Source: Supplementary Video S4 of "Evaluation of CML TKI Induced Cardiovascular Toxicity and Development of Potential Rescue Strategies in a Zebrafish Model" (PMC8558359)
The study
The authors treat zebrafish embryos with kinase inhibitors used or being developed for chronic myeloid leukaemia, and examine body shape, blood vessels and blood circulation. The line used is Tg(kdrl:EGFP), which expresses GFP in endothelial cells. Dechorionated embryos are kept in compound from 2 to 4 days post fertilization (dpf), starting after the main trunk vessels have formed and circulation has begun, and are examined at 4 dpf.

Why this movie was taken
It is one of a set of live recordings of circulation, one per treatment, with DMSO as the negative control in the study. This embryo received bosutinib at 20 µM, as the printed label says. It is a single panel, apparently transmitted light in colour from a stereo zoom microscope, showing part of the body; no fluorescence is visible, so colours are not marker signals. There is no printed clock or scale bar, and the frame interval is not stated.

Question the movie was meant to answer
What is the state of blood circulation in the trunk of an embryo treated with this compound?

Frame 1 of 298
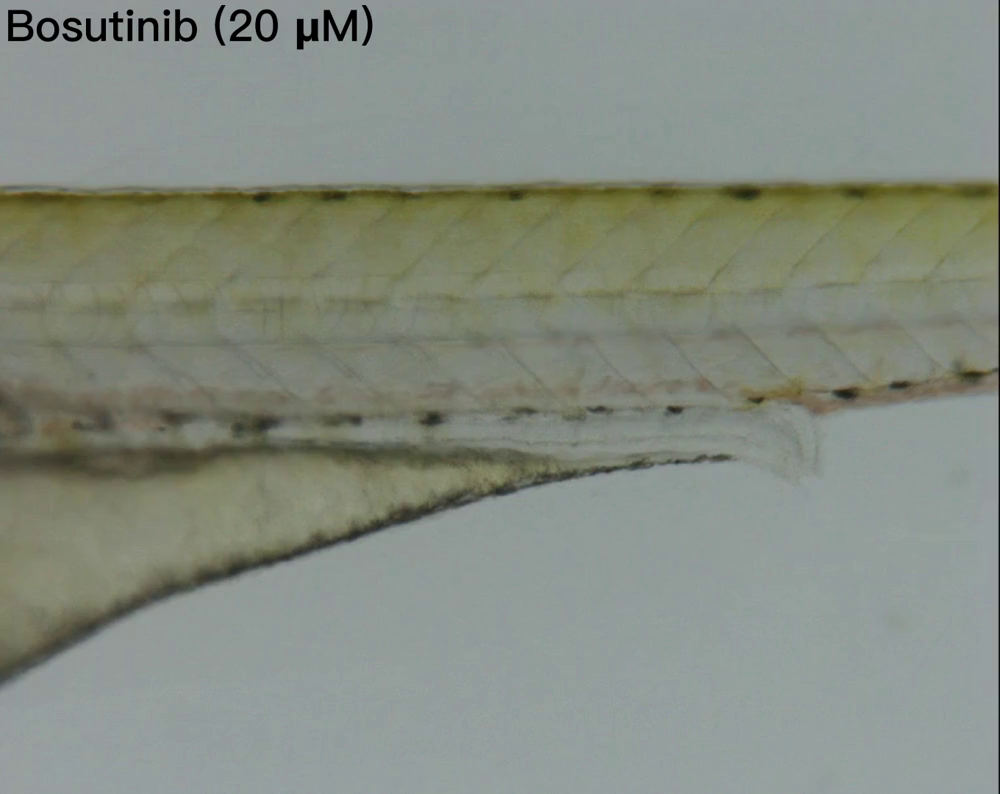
This is the trunk of a zebrafish larva, probably at 4 dpf, with the head end toward the broad yolk and the tail beyond the vent. Chevron-shaped muscle segments flank the notochord. Beneath them run the dorsal aorta, carrying blood tailward from the heart, and the posterior cardinal vein returning it; intersegmental vessels normally link the two along the somite boundaries. The gut lies below, over the tapering yolk. Because the tissue is transparent, haemoglobin in red cells provides a natural tracer of flow.

Bosutinib inhibits SRC and ABL family kinases, which in other work influence endothelial junctions, adhesion and permeability. Exposure began after the main vessels had formed and circulation had started, so the test is whether vessels and heart can sustain flow rather than whether the trunk vessels can first form.

Red cells are still present in the axial vessels: a haemoglobin-tinted band follows the ventral edge of the muscle and continues past the vent into the tail. The body axis is straight and the segments are regular, arguing against gross trunk deformity. The yolk side still bulges considerably, which could mean slow yolk use or some swelling. A still cannot separate flowing from stalled blood; that needs cell displacement in later frames.

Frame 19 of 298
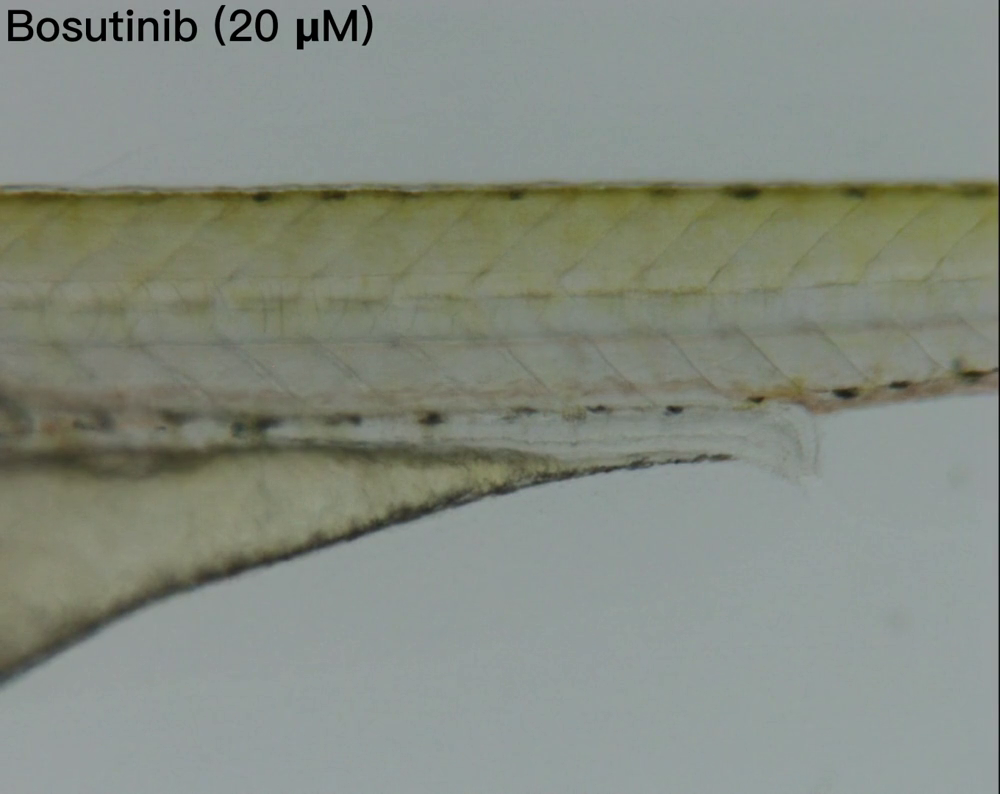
Blood is circulating in both axial vessels, in opposite directions, as a pumping heart with an intact loop requires. In the haemoglobin-tinted band along the ventral muscle edge, clumps of red cells and paler plasma gaps drift toward the head, so this band is the posterior cardinal vein returning blood. Beside the yolk they cover about one muscle segment in 30 frames. In a fainter line just under the notochord, the dorsal aorta, red cells travel toward the tail, crossing a segment near the vent in roughly 20 frames. Neighbouring melanophores and somite boundaries stay put, and the control tissue between the two vessels shows no such drift, so neither body movement nor video noise explains it.

An intersegmental vessel ahead of the vent also carries a slow file of red cells down from the back toward the vein, so it is draining as an intersegmental vein. In normal zebrafish about half of the intersegmental vessels become veins and half stay arteries (PMC6737902). The trunk muscle does not contract.

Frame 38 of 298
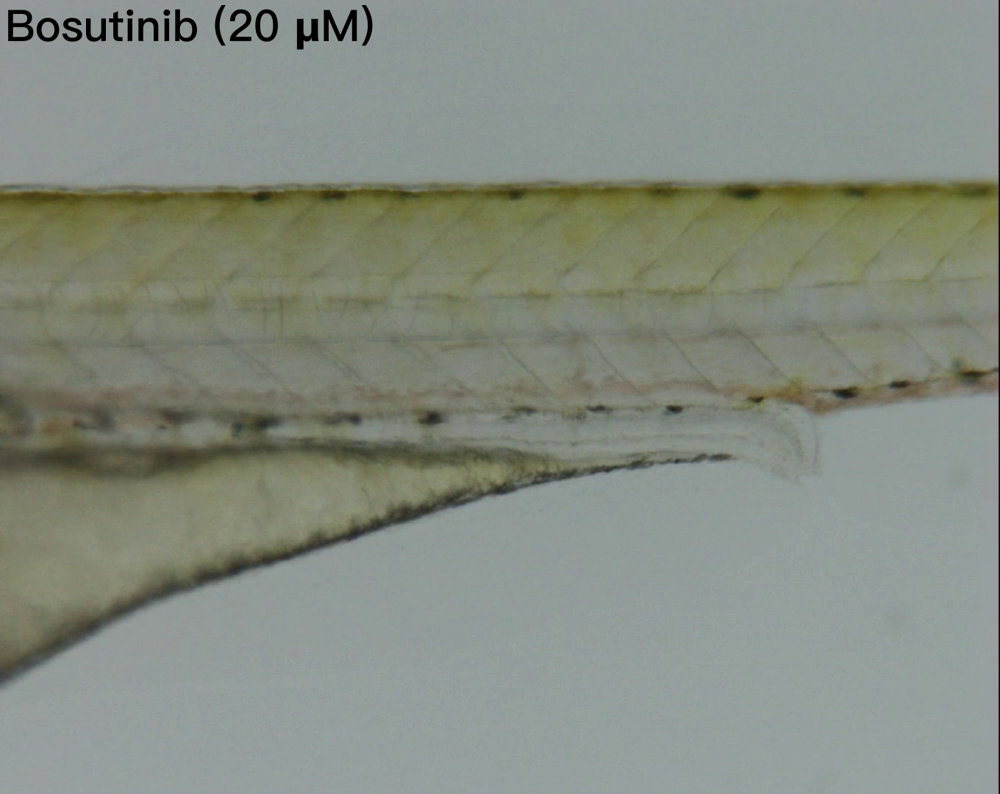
The trunk loop keeps working: venous blood runs headward below the muscle while arterial blood runs tailward under the notochord. Clumps in the cardinal vein beside the yolk advance about two thirds of a segment over this interval, at the pace seen before. The axial vein therefore stays filled because cells are replaced as fast as they leave, rather than because they are trapped.

Behind the vent the same vein moves about three times more slowly, a segment taking roughly 80 to 100 frames. Blood reaching the trunk gathers speed toward the head, probably because tributaries such as the intersegmental veins add their flow, although a narrower channel would have the same effect.

Beside the yolk, a dark clump of red cells descends one intersegmental vessel from the level of the notochord toward the vein. This vessel is therefore open and draining, but traffic is sparse, with a long empty stretch behind the clump. I see no pooled blood outside the vessels in this region.

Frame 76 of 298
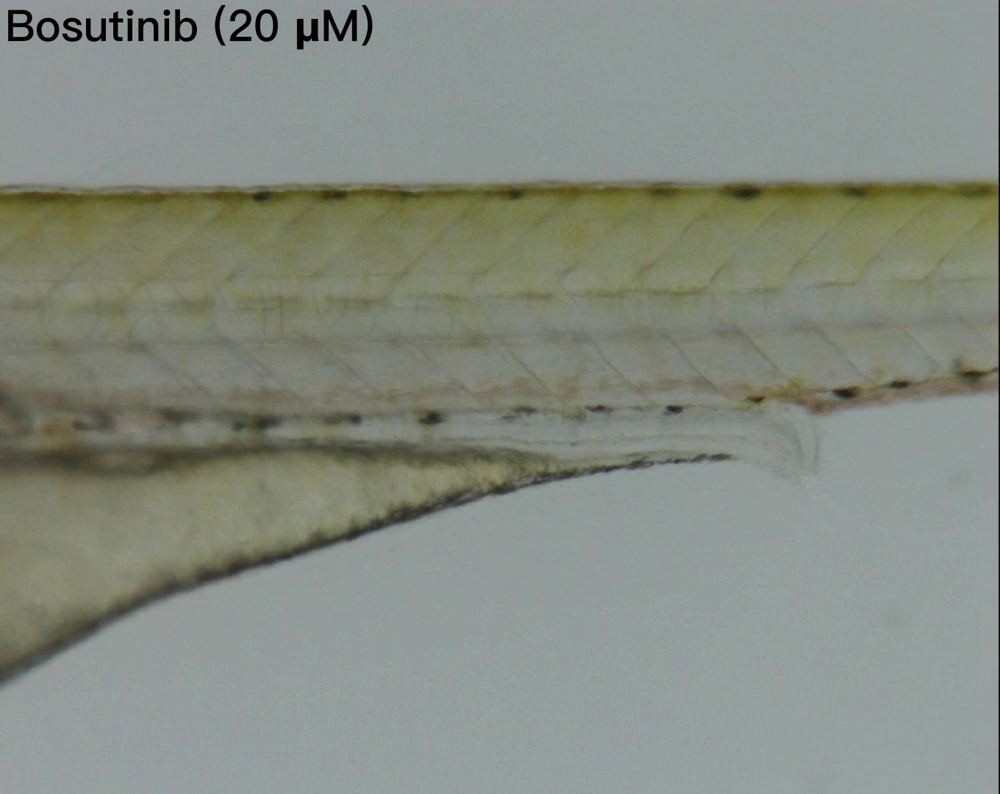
The aorta now shows its flow directly: a red-cell-rich stretch of blood enters from the yolk end and runs tailward under the notochord, covering about six segments in this interval. Its average speed there is several times that of the returning cardinal vein, whose clumps continue headward at about a segment per 30 frames. That contrast is expected of a loop in which the heart drives a narrow artery and a wider vein carries the same blood back more slowly.

The low, strongly tinted band is the cardinal vein, as its headward flow shows, and the aorta is the faint line above it. The clump beside the yolk keeps descending its intersegmental vein, and a vessel ahead of the vent carries a denser file of cells the same way. Ascending flow in intersegmental arteries is not resolved, perhaps because cells there are few or fast. Behind the vent a pale, cell-poor gap creeps headward along the vein, so red cells are unevenly spread in the returning blood. The hindgut and vent show no clear contraction.

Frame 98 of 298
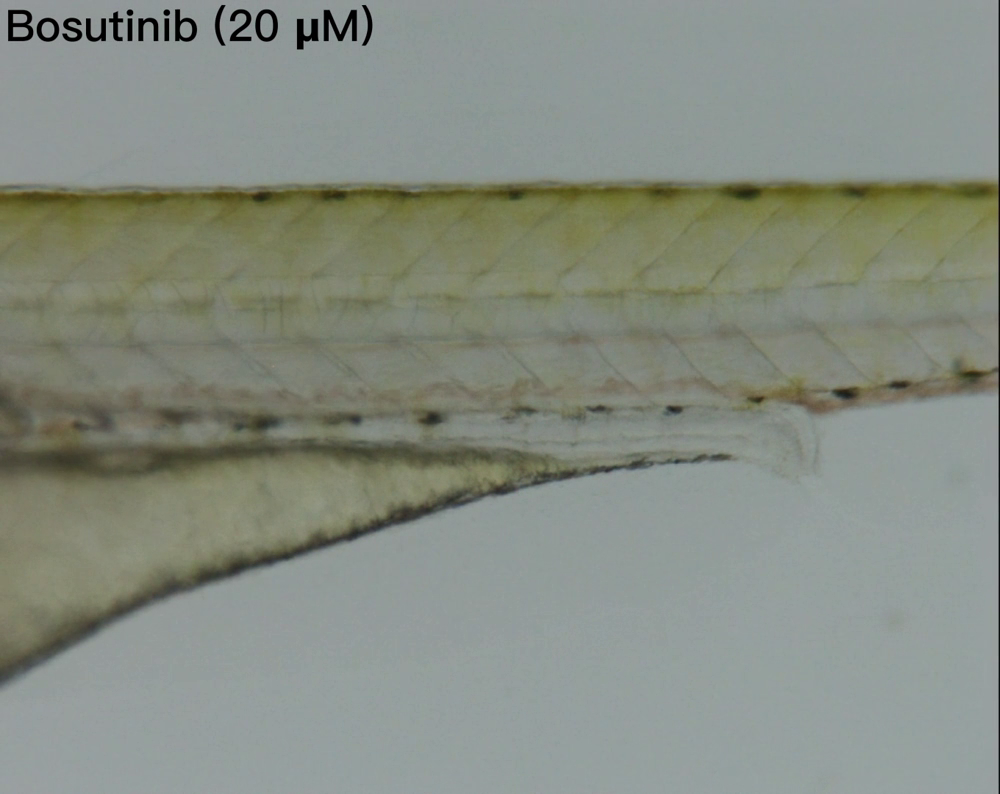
The red-cell-rich stretch in the aorta slows as it nears the vent: it advances only one to two segments here, after covering six over the previous interval. Aortic blood farther back is likewise slower than beside the yolk. Branches to the muscle and gut probably take off part of the flow on the way, so less is left to move down the aorta, although a change in vessel width could add to this.

In the cardinal vein, clumps and gaps with a scalloped upper edge pass headward at an unchanged pace, about a segment in 28 frames, so their changing grain is mainly red cells in transit. The clump descending beside the yolk reaches the vein, completing its passage down one intersegmental vein. A small vessel beside the hindgut, just ahead of the vent, also begins to carry red cells up toward the axial vein. Perfusion therefore reaches beyond the two main vessels. The trunk muscle stays still, and there is no sign that the circulation is failing.

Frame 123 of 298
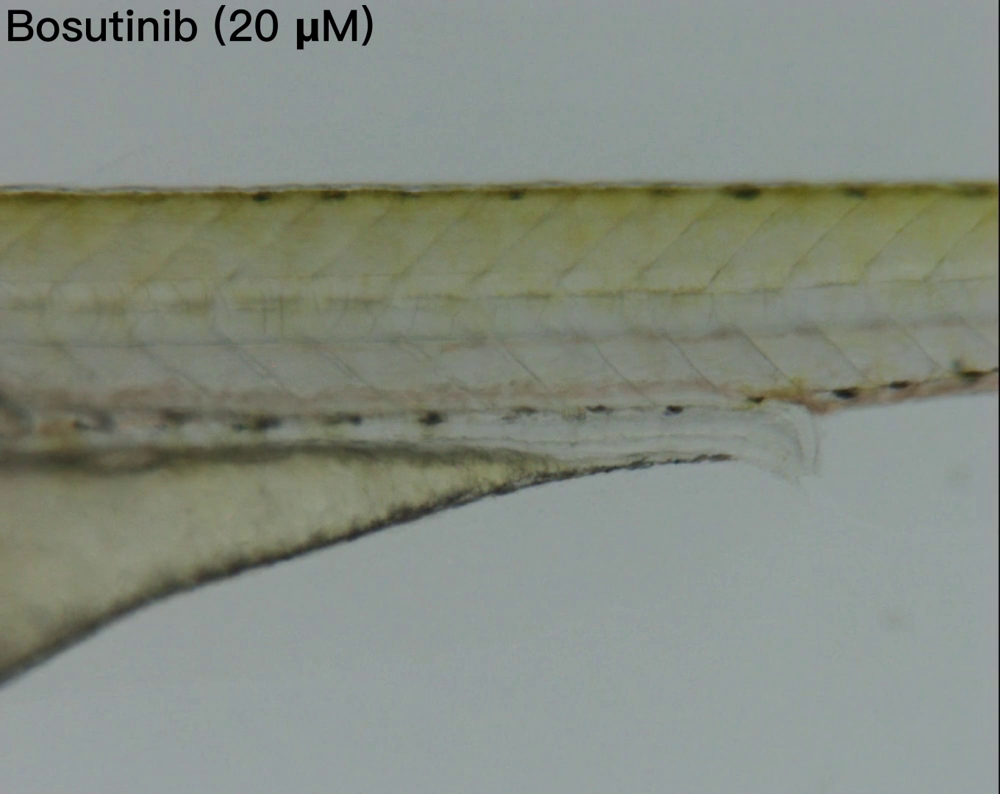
The gut moves while the circulation holds steady. At the start of the interval the lower border of the gut presses into the yolk as a rounded bulge beneath the forward melanophores. Now that bulge is shallower, and the stretch one to two segments nearer the vent thickens and sinks into the yolk instead. Gut contents or the gut wall may be shifting tailward, as in a slow contraction; zebrafish guts normally make regular contractions in both directions by 4 dpf (PMC7859111). A movement of the yolk surface itself could look similar, so the cause is only probable. The hindgut near the vent stays still.

Red cells continue headward in the cardinal vein, at about a segment in 30 frames beside the yolk, and tailward in the aorta. The blood band looks smoother than before, but cells are still passing through it, so smoothness here does not mean slowing. Cells in the small hindgut vessel travel up to the axial vein during this interval, so part of the gut is draining.

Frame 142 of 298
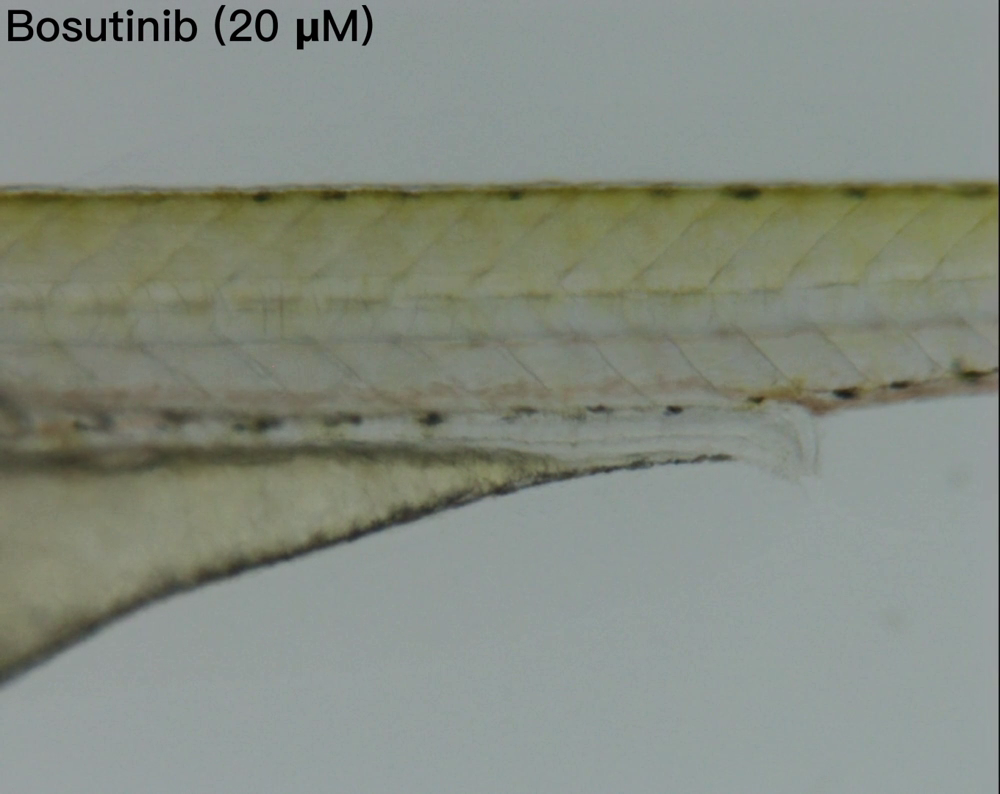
Blood keeps flowing steadily while the gut border over the yolk settles into its new shape. The forward bulge goes on flattening, and the stretch nearer the vent that has just thickened stays thick, so the change travels along the gut rather than reversing at once. That supports gut movement over a brief flicker, without showing whether muscle or shifting contents drives it.

Cardinal vein clumps move headward at about a segment per 30 frames, and aortic red cells near the vent move tailward. Neither stream stops or reverses within the interval. The vein neither empties nor becomes more congested because delivery and return remain roughly matched. Behind the vent the vein still moves slowly and in large clumps separated by pale gaps, which suggests sluggish, uneven return from the tail. The file of red cells descending the intersegmental vein ahead of the vent continues without a break, whereas the intersegmental vein beside the yolk is nearly free of cells. Perfusion therefore differs from segment to segment.

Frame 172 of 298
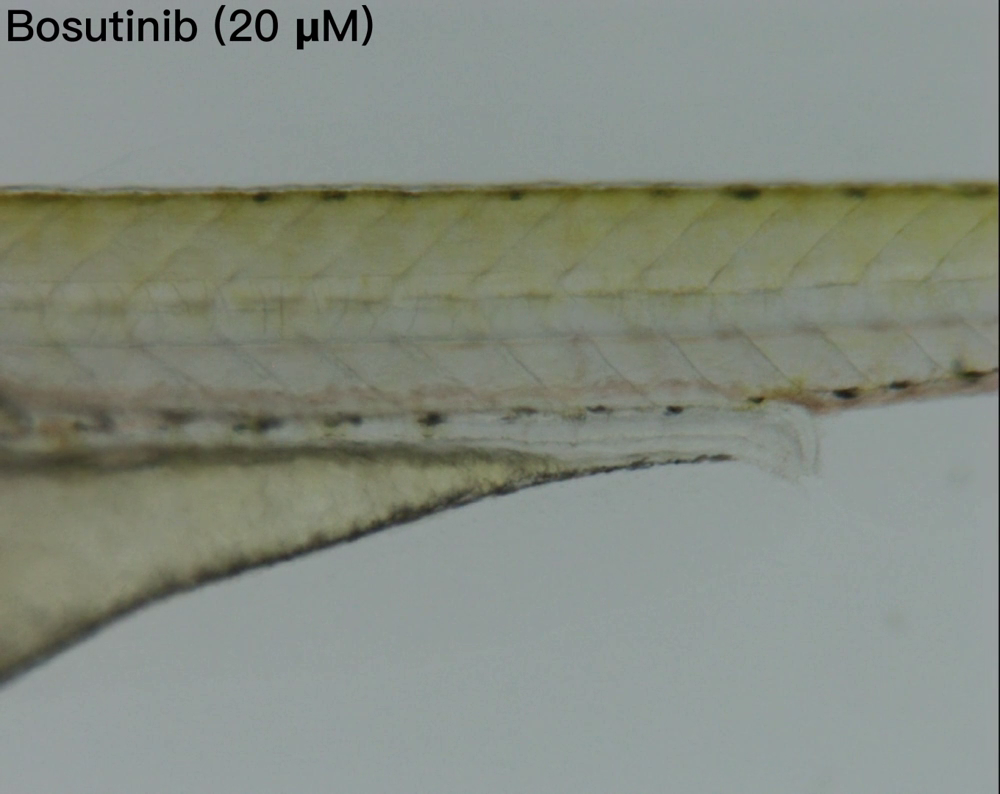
Several intersegmental veins carry red cells down toward the axial vein in this interval, so blood is reaching the back and returning. New dark clumps start down the vein beside the yolk and down another two segments nearer the tail; a third descends just behind the vent, and a fourth enters the cardinal vein through the lower part of its vessel. All run from back to belly. Their wide spacing means that few red cells enter these vessels, while the vein ahead of the vent is supplied almost continuously. The small hindgut vessel also delivers another clump to the axial vein.

Cardinal vein blood continues headward beside the yolk, perhaps slightly more slowly, at about a segment in 32 frames, and aortic blood continues tailward. The forward gut bulge flattens further against the yolk.

A small warm-tinted patch among the melanophores above the yolk holds its place and shape. Its fixed position does not show whether it is pigment cells or blood in a vessel near the gut.

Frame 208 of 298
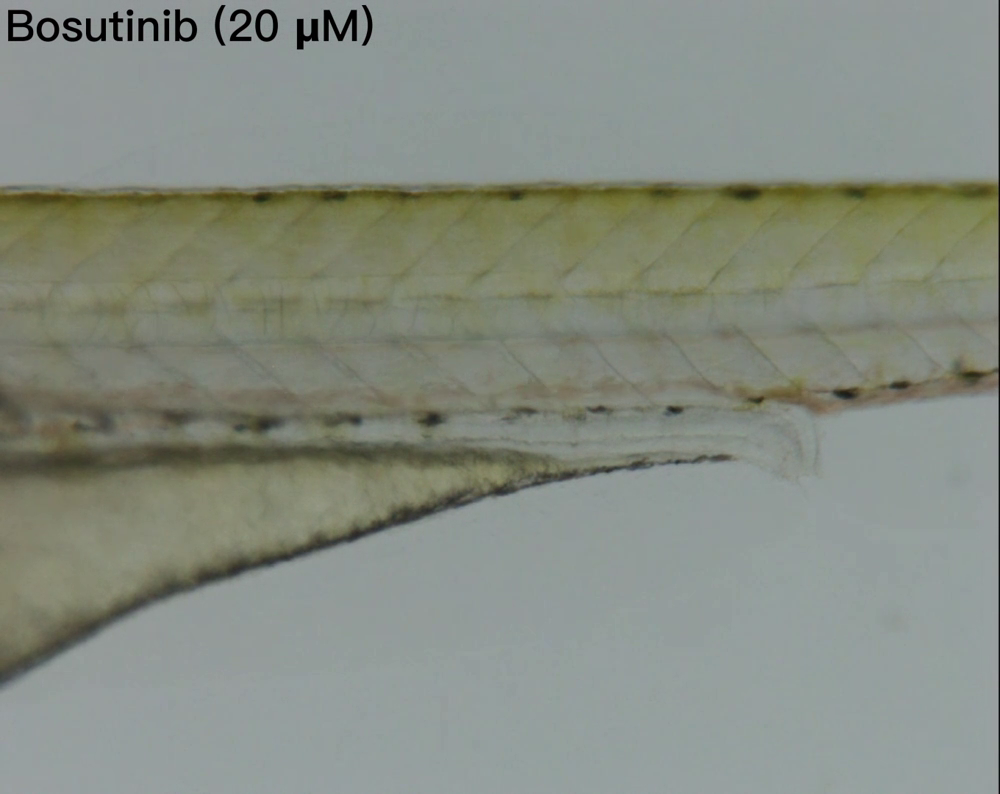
A cell-poor stretch of blood runs tailward along the aorta, covering almost three segments between about frames 188 and 208, while red-cell clumps in the cardinal vein below move headward at about a segment in 32 frames. The opposite movements in two parallel vessels show that the arterial supply and venous return are both running, and that red cells are spread unevenly along the arterial stream.

The haemoglobin tint is strongest just behind the vent, where the caudal vein continues into the posterior cardinal vein, and the venous blood there also moves slowest, at about a third of its speed beside the yolk. Slow, densely packed blood in a wide vessel would give this, and so would the vessel lying close to the surface. The clumps still advance and the tint does not deepen, so this is slow passage rather than a block. The forward gut bulge has nearly disappeared into an even border against the yolk, while the hindgut and vent show no contraction.

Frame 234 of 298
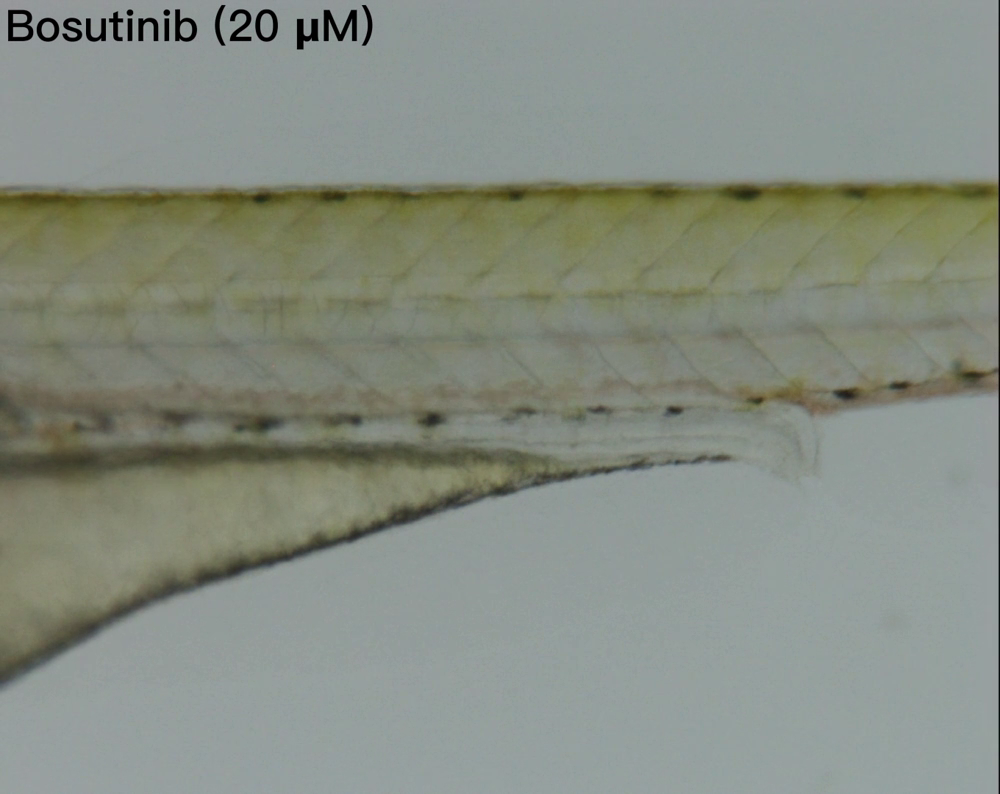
The cell-poor stretch in the aorta slows as it approaches the vent, advancing about two segments here compared with almost three in less time before. The aorta therefore again loses speed toward the tail, as expected if its branches draw off blood along the way. Red-cell clumps in the cardinal vein continue headward, at about a segment in 34 frames beside the yolk, so the venous stream is little changed.

The small vessel beside the hindgut sends several more clumps up into the axial vein, its busiest spell so far, and the intersegmental vein beside the yolk carries its dark clump farther down. These small channels pass cells in separate bursts, whereas the axial vein runs continuously.

Red cells stay confined to the vessels: no haemoglobin tint spreads into the tissue around the gut or into the fin fold near the vent. With blood moving, this suggests that the walls hold red cells under flow, although leakage of plasma would be invisible without a tracer.

